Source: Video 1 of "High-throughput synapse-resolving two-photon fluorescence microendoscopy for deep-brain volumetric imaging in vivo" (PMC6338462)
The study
The authors add a Bessel focus (a focus stretched along the depth axis) to two-photon imaging through GRIN lenses implanted in the mouse brain, and test it for imaging neurons in volumes of deep tissue.

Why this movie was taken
It is an example functional recording from Mouse 1, an awake, head-fixed Vgat-Cre mouse with a 0.5 mm singlet GRIN lens in the lateral hypothalamus. GABAergic neurons express the calcium sensor GCaMP6s (grey scale, brighter when calcium rises). Each frame is one 2D scan of the Bessel focus (axial width 63 µm), so it projects a volume of about 310 × 310 × 63 µm and structures at different depths can overlap. Left panel: unregistered recording. Right panel: same recording after rigid, then non-rigid, correction of lateral motion. The printed clock runs from 0 min 0 s to about 4 min 7 s. Scale bar 20 µm. Whether this session was at the end of the light or dark cycle is not stated.

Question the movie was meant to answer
How do the signal, position and focus of the labelled neurons behave over time in an awake mouse, before and after lateral motion correction?

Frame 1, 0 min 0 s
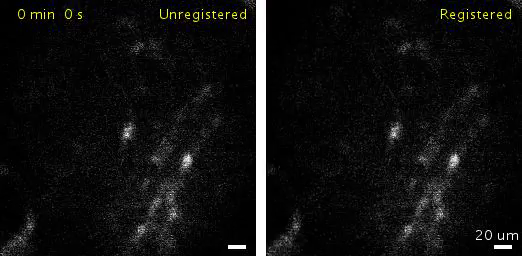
These are GABAergic neurons of the lateral hypothalamus, a deep region whose inhibitory cells are known from other work to influence feeding, reward and arousal. Cre driven by the Vgat gene limits GCaMP6s to these cells, so glutamatergic neighbours stay dark. When a neuron fires, voltage-gated channels admit calcium, which binds the sensor and brightens it. GCaMP6s rises over a few hundred milliseconds and decays over a second or more, so it reports bursts better than single spikes. The recording will test which cells change activity, and whether the awake animal's brain movement, sideways or in depth, could be mistaken for it.

At the start, two compact bodies about 15–20 µm long, probably somata, stand out with high GCaMP6s signal, while most other labelled structures are dim. Fainter oblique bands, some converging in a fork, are probably dendrites or axons, perhaps with overlapping cells, since the 63 µm depth is collapsed and apparent junctions need not be real branches. One frame cannot separate high calcium from strong expression or better focus, so these two cells may or may not be firing. The neurons lie in nearly the same places in both panels, so the tissue is close to its reference position.

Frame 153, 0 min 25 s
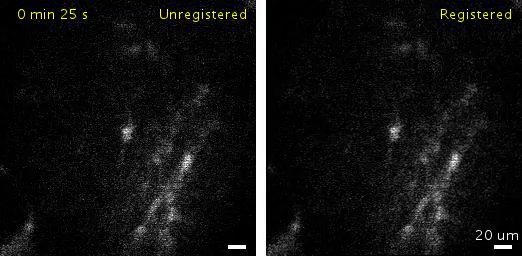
The GABAergic neurons respond together at about 24–25 s, just as the animal moves. At 24 s the central cells jolt sideways by about 6 µm and are back within half a second, and in the same second GCaMP6s rises in several separate structures: the fork's left arm, its link to the right-hand soma and the band above them all gain roughly 50%, and the left-hand bright soma about 15%. The neurons have returned to place while the signal stays up, and the paired cells near the top of the field and the structure in the lower-left corner do not follow. A change in illumination would brighten everything, so a calcium rise in a subset of neurons is the better reading, although a shift in depth is not yet excluded.

A smaller rise comes first, at about 6–9 s, mainly in the link (about a third) with lesser gains in the left arm and lower fork. Otherwise the two somata hold a high signal, by tonic firing or a high baseline. Single frames are photon-poor, so strands and tapers that appear in one frame and vanish in the next are mostly noise.

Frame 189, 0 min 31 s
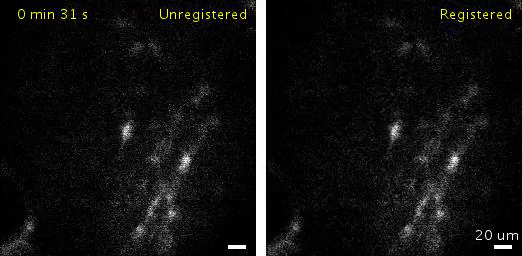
The GABAergic neurons keep the raised GCaMP6s signal that began with the jolt at 24 s. From 25 to 31 s the fork's left arm is about 55% brighter than just before it, the link to the right-hand soma and the band above about 40%, and the bright somata about 20% (left) and 12% (right). The rise in the left-hand soma is slower, still climbing at 30 s. A single burst would probably have faded within a few seconds with GCaMP6s, so the neurons are probably firing repeatedly, perhaps because the animal is moving or aroused; no behaviour is shown to confirm it.

The link looks dimmer in some frames and strong in others only half a second apart, which is mostly photon noise around a raised level. The tissue wanders sideways by up to about 3 µm, and registration removes this. The somata keep the same shape and width as before the event, which speaks against a loss or gain of focus as the cause. The left-hand soma's thin lower process flickers near the detection limit, but with frames averaged it is there all along.

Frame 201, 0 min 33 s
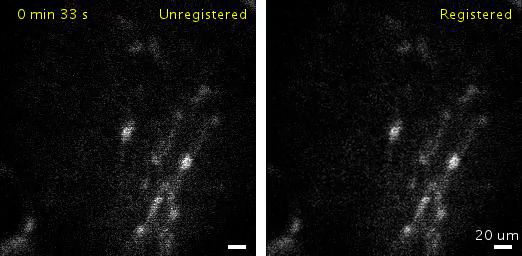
The GABAergic neurons remain in their active phase over these two seconds. The fork's left arm is still about 60% and its link about 40% above their levels before 24 s, and the left-hand soma is about a quarter brighter, so GCaMP6s signal has now been held for eight seconds. That is longer than one burst would last, and points to continued firing rather than a single event.

The brain moves a little: both bright somata shift sideways together by about 2 µm and registration holds them still, while the signal does not change with the shift. The fork's left arm and the small spots along the oblique bands stand out better than at the start because they are brighter, not because they have come into sharper focus; the somata have kept their size. The right-hand soma's changing outline, and the left-hand soma's lower process fading from view, are within the photon noise of single frames.

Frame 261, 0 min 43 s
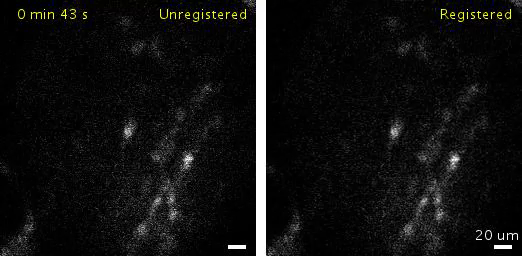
The GABAergic neurons now come down from the raised state, and not all together. The link between the fork and the right-hand soma falls first, reaching its earlier level by about 36–39 s, with the small spot beside the fork close behind. The fork's left arm and the band above stay about 50% up until nearly 40 s, then drop to about 25% by 43 s, while the left-hand soma sinks from its peak within a few seconds. Different time courses in structures that share the same illumination and movement suggest that different neurons, or parts of them, fire for different lengths of time. A depth shift reversing would be expected to change them at the same moment.

The central cells make one brief sideways jolt of about 2.5 µm near 37 s, which registration removes and which leaves no step in the signal. The apparent tapering of the somata and the breaking of the left arm into beads at 43 s are small beside the noise of one frame; with neighbouring frames averaged, the anatomy is unchanged.

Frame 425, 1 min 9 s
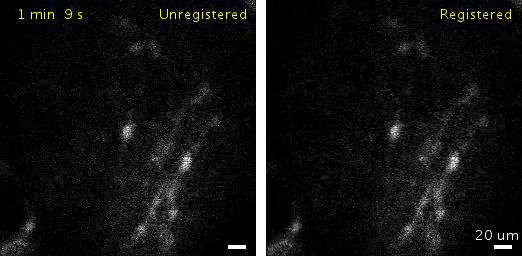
The GABAergic neurons finish their decline by about 50 s, rest, then start a second, gentler rise from about 64 s. By 69 s the fork's link to the right-hand soma and its left arm are about 40% brighter than at 54–60 s, the right-hand soma and apex 15–20%, and the left-hand soma about 12%. The paired cells near the top and the structure in the lower-left corner do not change, so a change in illumination is unlikely. The gain builds over several seconds, as expected if firing increases gradually, rather than in the half-second seen at 24 s.

No jolt comparable to that at 24 s precedes this rise, so a large sudden movement is not needed for one. Conversely, at 52 s the right-hand soma and fork are jolted by about 4 µm and the neurons do not brighten. Sideways motion therefore does not by itself create signal. The bead and spot that seem to come and go along the bands are at the limit of single-frame noise.

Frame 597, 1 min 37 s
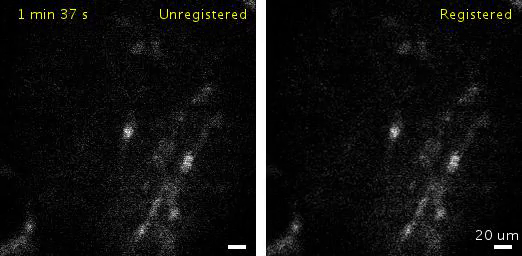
The GABAergic neurons leave the gentle rise at different speeds. The fork's link to the right-hand soma peaks at about 70 s and falls back by about 80 s, while the fork's left arm stays roughly 20–35% above its resting level to the end of the interval, and the right-hand soma eases down slowly. A decline over ten seconds is slower than GCaMP6s alone would give after one burst, so firing probably tapers off rather than stopping. This is the order seen after the first event, link first and left arm later, which fits different cells or branches with their own activity.

The dim oval beside the right-hand soma is modestly brighter while the link is, then weakens. It stays in place with frames averaged, so its clarity in any one frame is mostly a matter of photons. The left-hand soma's lower process is likewise always there and only sometimes visible. Sideways drift stays within about 2 µm, and registration steadies it.

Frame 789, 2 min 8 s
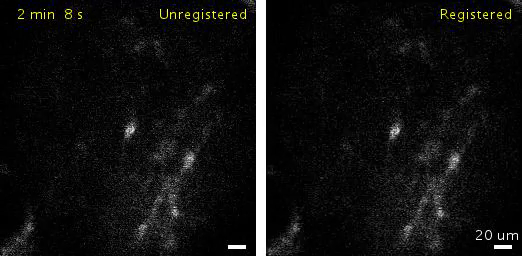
The GABAergic neurons are near their resting level for most of this interval, even though the animal moves more. The central cells jolt sideways by about 3.5 µm at 111 s and about 7 µm at 122 s, yet GCaMP6s rises by only about 10% in the fork and neighbouring bands afterwards, and not at all in the two bright somata. That matters for the event at 24 s: a jolt just as large can pass with almost no gain, so the large rise then was probably calcium rather than displacement.

At 122 s the cells in the middle lines of the scan move by about 7 µm and those above and below by 2–4 µm, across the whole width of the field. The brain therefore probably moved while the frame was being drawn, which bends the image and calls for non-rigid correction; it need not have deformed. The lower-left structure does not move at all. The fork's shifting bright parts are mostly photon noise.

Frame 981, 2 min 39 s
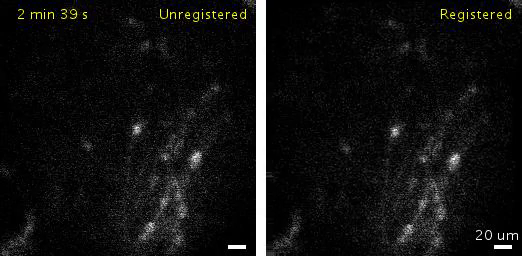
The animal's brain jolts at 2 min 39 s, and the GABAergic neurons begin to brighten in the same second. Nearly the whole field moves sideways by about 9 µm, the largest shift so far, and the fork, the upper band and the small spots beside them are already about 30% brighter than in the preceding seconds, while the somata have not yet risen. Registration realigns the cells. The gain appears in many structures at once, as it did at 24 s, so it probably starts another calcium rise, though one displaced frame cannot exclude a change in depth.

Before this, the neurons are quiet: a jolt of about 6 µm at 2 min 20 s is followed by no rise, and the link's strength at 138, 143 and 148 s differs little beyond noise. The lower-left structure stays exactly still, although the lower end of the fork, drawn by the same scan lines, moves with the rest. So it probably does not move with the imaged brain; it may be tissue held against the lens or fluorescence fixed at its edge, rather than a neuron in shearing tissue.

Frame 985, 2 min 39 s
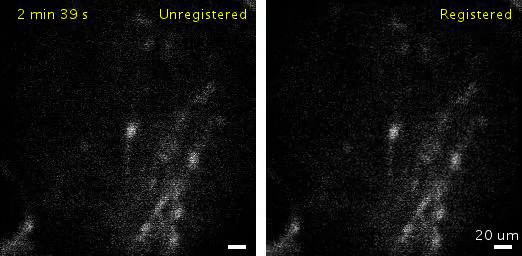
The animal's brain swings back within the same second, while the GABAergic neurons stay brighter than before the jolt: the fork and neighbouring bands hold a gain of about a quarter, and the two bright somata have not clearly risen. The left-hand soma regains about 6 µm of its displacement and the right-hand one about 3 µm, while the paired cells near the top are still more than 10 µm out of place. Because each row of cells is scanned at a different instant, the brain is probably moving during the frame; true deformation isn't needed.

A frame drawn during such movement is smeared, so the exchange of bright parts around the fork says little about which neurite is active. The left-hand soma's straight lower process, clear here over about 35–40 µm, is a standing part of the cell that averaging earlier frames also reveals, and probably one of its neurites. Registration aligns the somata again. Whether the gain is calcium or depth depends on whether it outlasts the movement.

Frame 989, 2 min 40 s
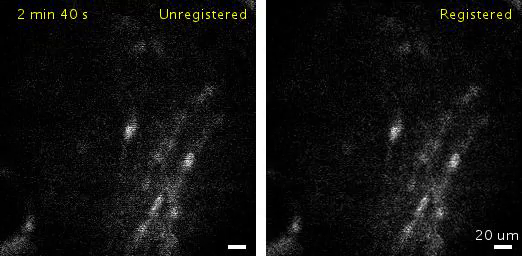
The GABAergic neurons brighten further as the brain comes to rest. The central cells are within 1–2 µm of their usual places, and GCaMP6s is about 55% above its level before the jolt in the fork and neighbouring bands, with the fork's left arm up by about 80% and the left-hand soma starting to rise. Signal that grows after the displacement has gone is what a calcium rise predicts, and GCaMP6s rises over a few hundred milliseconds, so the timing fits neurons recruited with the movement. A lasting depth change could also brighten them, but earlier jolts of similar kind left no such gain.

The largest returns, about 10 µm, are in the cells near the top, which were furthest out in the previous frame, and the somata complete theirs. The left arm's bright rod is the same spindle-shaped stretch, about 25 µm long, that stands out whenever the fork is active, so it probably marks the most responsive neuron or thick dendrite in this field.

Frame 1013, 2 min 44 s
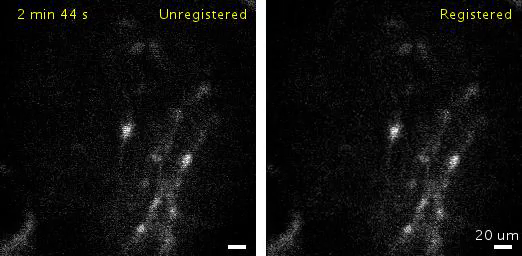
The GABAergic neurons hold a clear, shared calcium signal after the movement has ended. From 2 min 40 s to 2 min 44 s the fork, the upper band and the spots beside the right-hand soma stay about 50% above their level before the jolt, and the left-hand soma reaches its own peak, about a third up, near 2 min 41–42 s. The paired cells near the top and the lower-left structure stay flat, so it is not a general brightening. The somata keep the same width as before, which makes a change of focus unlikely, and a gain held this long probably needs continued firing rather than one burst.

This is a second event like that at 24 s: the same structures, a similar size, and again locked to a jolt. In other mice, LH Vgat neurons vary strongly with feeding and with sleep and waking (PMC7430996), so arousal or an attempted movement could drive it; the movie shows no behaviour. The central cells drift back by about 4 µm, which registration removes, and the rod softening into a strand is within single-frame noise.

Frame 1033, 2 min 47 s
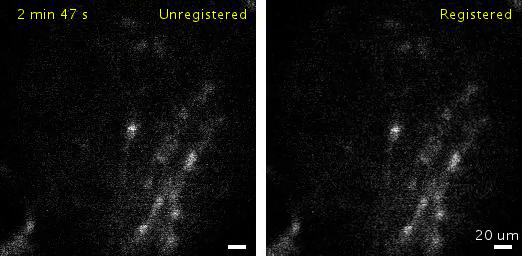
The GABAergic neurons keep their raised GCaMP6s signal, about 40% above the level before 2 min 39 s in the fork and upper band, while the animal's brain shifts again. Both bright somata move sideways by about 5 µm between 2 min 45 s and 2 min 47 s, yet the neurons do not brighten further, so the signal follows the earlier onset and not each displacement. The fork's lower end moves less than the somata, as expected when a frame is drawn during movement, and registration realigns them. The lower-left structure stays still.

Decline has begun in places: the fork's link to the right-hand soma is down to about a quarter above rest, whereas the fork's left arm, the upper band and the small spot by the dim oval are still up by 40–50%. That is the order seen after 24 s, and it suggests these structures belong to cells or branches with different firing. The oval's darker centre is too faint in one frame to identify an excluded nucleus, so it could be one soma or overlapping structures.

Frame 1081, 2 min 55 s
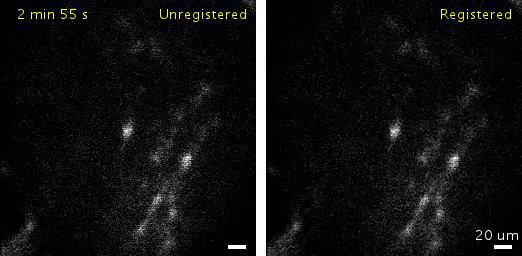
The GABAergic neurons continue their long active phase unevenly. The fork's left arm is still about 50% above its level before 2 min 39 s at 2 min 52–55 s, as is the spot by the dim oval, while the upper band begins to fall and the link is only about 10% up. With no fresh large jolt, a gain held this long after the onset implies continued firing, because GCaMP6s from one burst would have decayed. Neighbouring structures in the same projected volume now differ clearly, which argues against one depth shift behind the whole event.

The brain drifts back in two small steps: about 2 µm within the first second, then a hold, and about 2 µm more near 2 min 53 s. Neither step changes the signal, and registration removes both. The left arm passing from rod to beads to thin strand is within the photon noise of single frames, since averaged frames show the same spindle-shaped stretch and tapering neurite throughout. The oval's fading is equally uncertain.

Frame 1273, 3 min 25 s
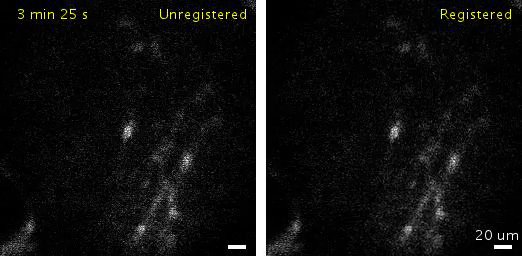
The GABAergic neurons return to rest. The fork's left arm and the upper band fall steadily and are back near their earlier level by about 3 min 4 s, while the spot by the dim oval lags, still about 20% up near 3 min 8 s. The calcium event therefore lasts about 20–25 s in most structures, far longer than the movement of one or two seconds that opened it. Afterwards a small gain of 10–20% appears in the fork and nearby spot at about 3 min 15–22 s, close after two brief opposite jolts of about 3 µm at 3 min 13–15 s; it is weak enough that a link to movement is only suggestive.

The fork's link seems to come and go every five seconds, but averaging frames around each moment leaves only small differences, much of them noise. The link is permanently present and slightly brighter in the small late gain. Both bright somata stay recognisable and otherwise within about 2 µm of place, with no change of focus to see.

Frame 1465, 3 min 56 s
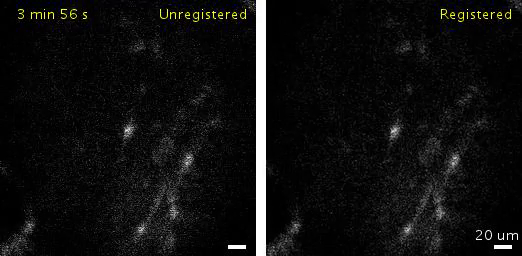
The GABAergic neurons are mostly quiet, with one modest rise. At 3 min 33 s the brain jolts, by 2–3 µm in the central cells and about 9–10 µm in the paired cells near the top, and over the next few seconds the upper band gains about a third and the fork's link, its left arm and the right-hand soma about 20%, while the left-hand soma does not respond. The gain is gone by about 3 min 41 s. Further brief jolts of about 3 µm at 3 min 41–46 s bring no clear rise, so movement and activity are only loosely coupled here. Registration removes these shifts.

By 3 min 55 s the fork and bands reach about their lowest level of the recording, and the single bright strand seen at 3 min 56 s is not matched by any gain in the link when neighbouring frames are averaged. It is more likely the ordinary neurite sampled with few photons than a new calcium event. The dim oval fills out in the same frame for probably the same reason, and remains one blurred soma or several overlapping structures.

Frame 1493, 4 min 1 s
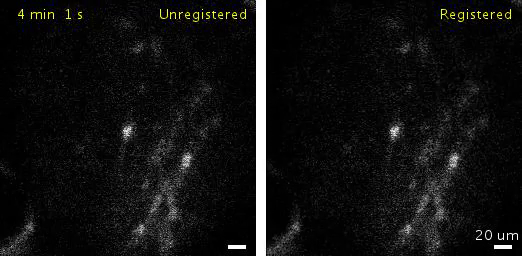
The GABAergic neurons come up a little from their low point. Between about 3 min 58 s and 4 min 1 s GCaMP6s rises by about 20–25% in the fork's left arm, its link to the right-hand soma and the small spot beside it, with the upper band following similarly and the bright somata up about 10%. The rise comes within a second or two of a small sideways shift of 2–3 µm at 3 min 59 s. It resembles a weak version of the earlier shared events, in the same cells and again near a movement, so modest shared activity is the likeliest reading, though it is close to the noise and a chance overlap is possible.

The link's break-up and return, and the left arm passing from strand to bead to rod, are mostly single-frame noise on top of this gain. The dim oval fading into a streak cannot be interpreted from one frame for the same reason. Registration removes the small shift, and nothing in the somata's shape suggests lost focus.

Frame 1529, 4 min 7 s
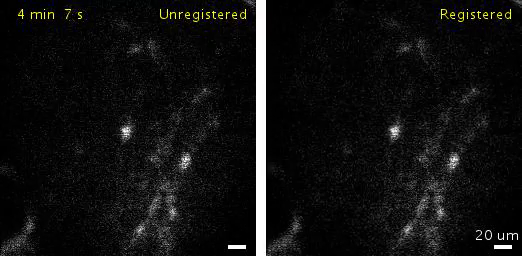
The GABAergic neurons end the recording as their last small rise fades. The fork's link to the right-hand soma loses about a quarter of its signal between 4 min 1 s and 4 min 7 s, and the left arm dips slightly, a pace that fits GCaMP6s decay after firing slackens. Sideways motion is small apart from a shift of about 2 µm in the last second, so it explains none of this.

Both bright somata still hold a high signal. The left-hand one ends about where it began, and the right-hand one about 15% dimmer, which could be slow bleaching, less firing or both. Their brightness between events could be tonic firing or simply strong sensor expression, and the movie cannot separate these. What it does show is that every structure seen at the start is still in the same place after registration, with the same width and sharpness when frames are averaged, as expected if a 63 µm focus tolerates small axial shifts. The oval's shrinking to a spot in the last frames is within photon noise.

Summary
GABAergic neurons in the lateral hypothalamus report calcium through GCaMP6s: firing admits calcium, which brightens the sensor within a few hundred milliseconds, and the signal decays over about a second or more. Two somata stay bright throughout, by tonic firing or a high baseline. On top of this the neurons show two clear shared calcium events, starting at 24 s and at 2 min 39 s, each in the same second as a sideways jolt of the brain (about 6 and 9 µm). The fork's left arm gains about 45–55%, its link and the upper band about 30–45%, and the bright somata 10–25%; the paired cells near the top hardly change. The link falls back within about 15 s, the left arm and upper band in about 25 s. Smaller rises follow near 7 s, 1 min 10 s, 3 min 35 s and 4 min 1 s.

Most one-frame changes in neurite shape are photon noise: averaged frames show the same anatomy from start to finish.

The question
The movie answers most of this. Position: before correction the neurons wander by a micrometre or two and jolt, most strongly at 24 s, 2 min 2 s, 2 min 20 s and 2 min 39 s; after correction they stay within about a micrometre. Different scan lines are displaced by different amounts, so motion during the frame is probably why non-rigid correction is needed. Focus: the bright somata keep their width and no structure is lost, as expected for a 63 µm focus; the authors report the same for a companion recording from another mouse. A projection cannot measure depth, so small axial shifts remain possible. Signal: the neurons rise together in two main events that outlast the movement by many seconds. Jolts of 6–7 µm at 2 min 2 s and 2 min 20 s bring little or no rise, so displacement alone does not explain them.

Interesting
1. Two calcium events begin with the largest jolts, but other jolts have no such effect. Movement with arousal may recruit these neurons, while passive or brief motion does not. I am confident of the events and less sure of the cause, since no behaviour is shown. Behavioural video, pupil size or muscle recordings with a calcium-insensitive red marker would test it.

2. The structures recover in the same order after both main events: the fork's link first, then the left arm and upper band. Different cells or branches probably fire for different times, though overlap within the projection could mix them. A Gaussian-focus stack to trace each neurite would help.

3. The lower-left structure never moves, even when the fork beside it shifts by 9 µm, and shows no slow signal change. It is probably fixed to the lens or its edge rather than a moving neuron. Imaging with the lens refocused, or histology, would tell.

4. The two somata stay bright for four minutes. They may fire tonically or express much sensor; nuclear accumulation of GCaMP is a known side effect in other work (PMC5904127). Cell-attached recording or histology would separate these.

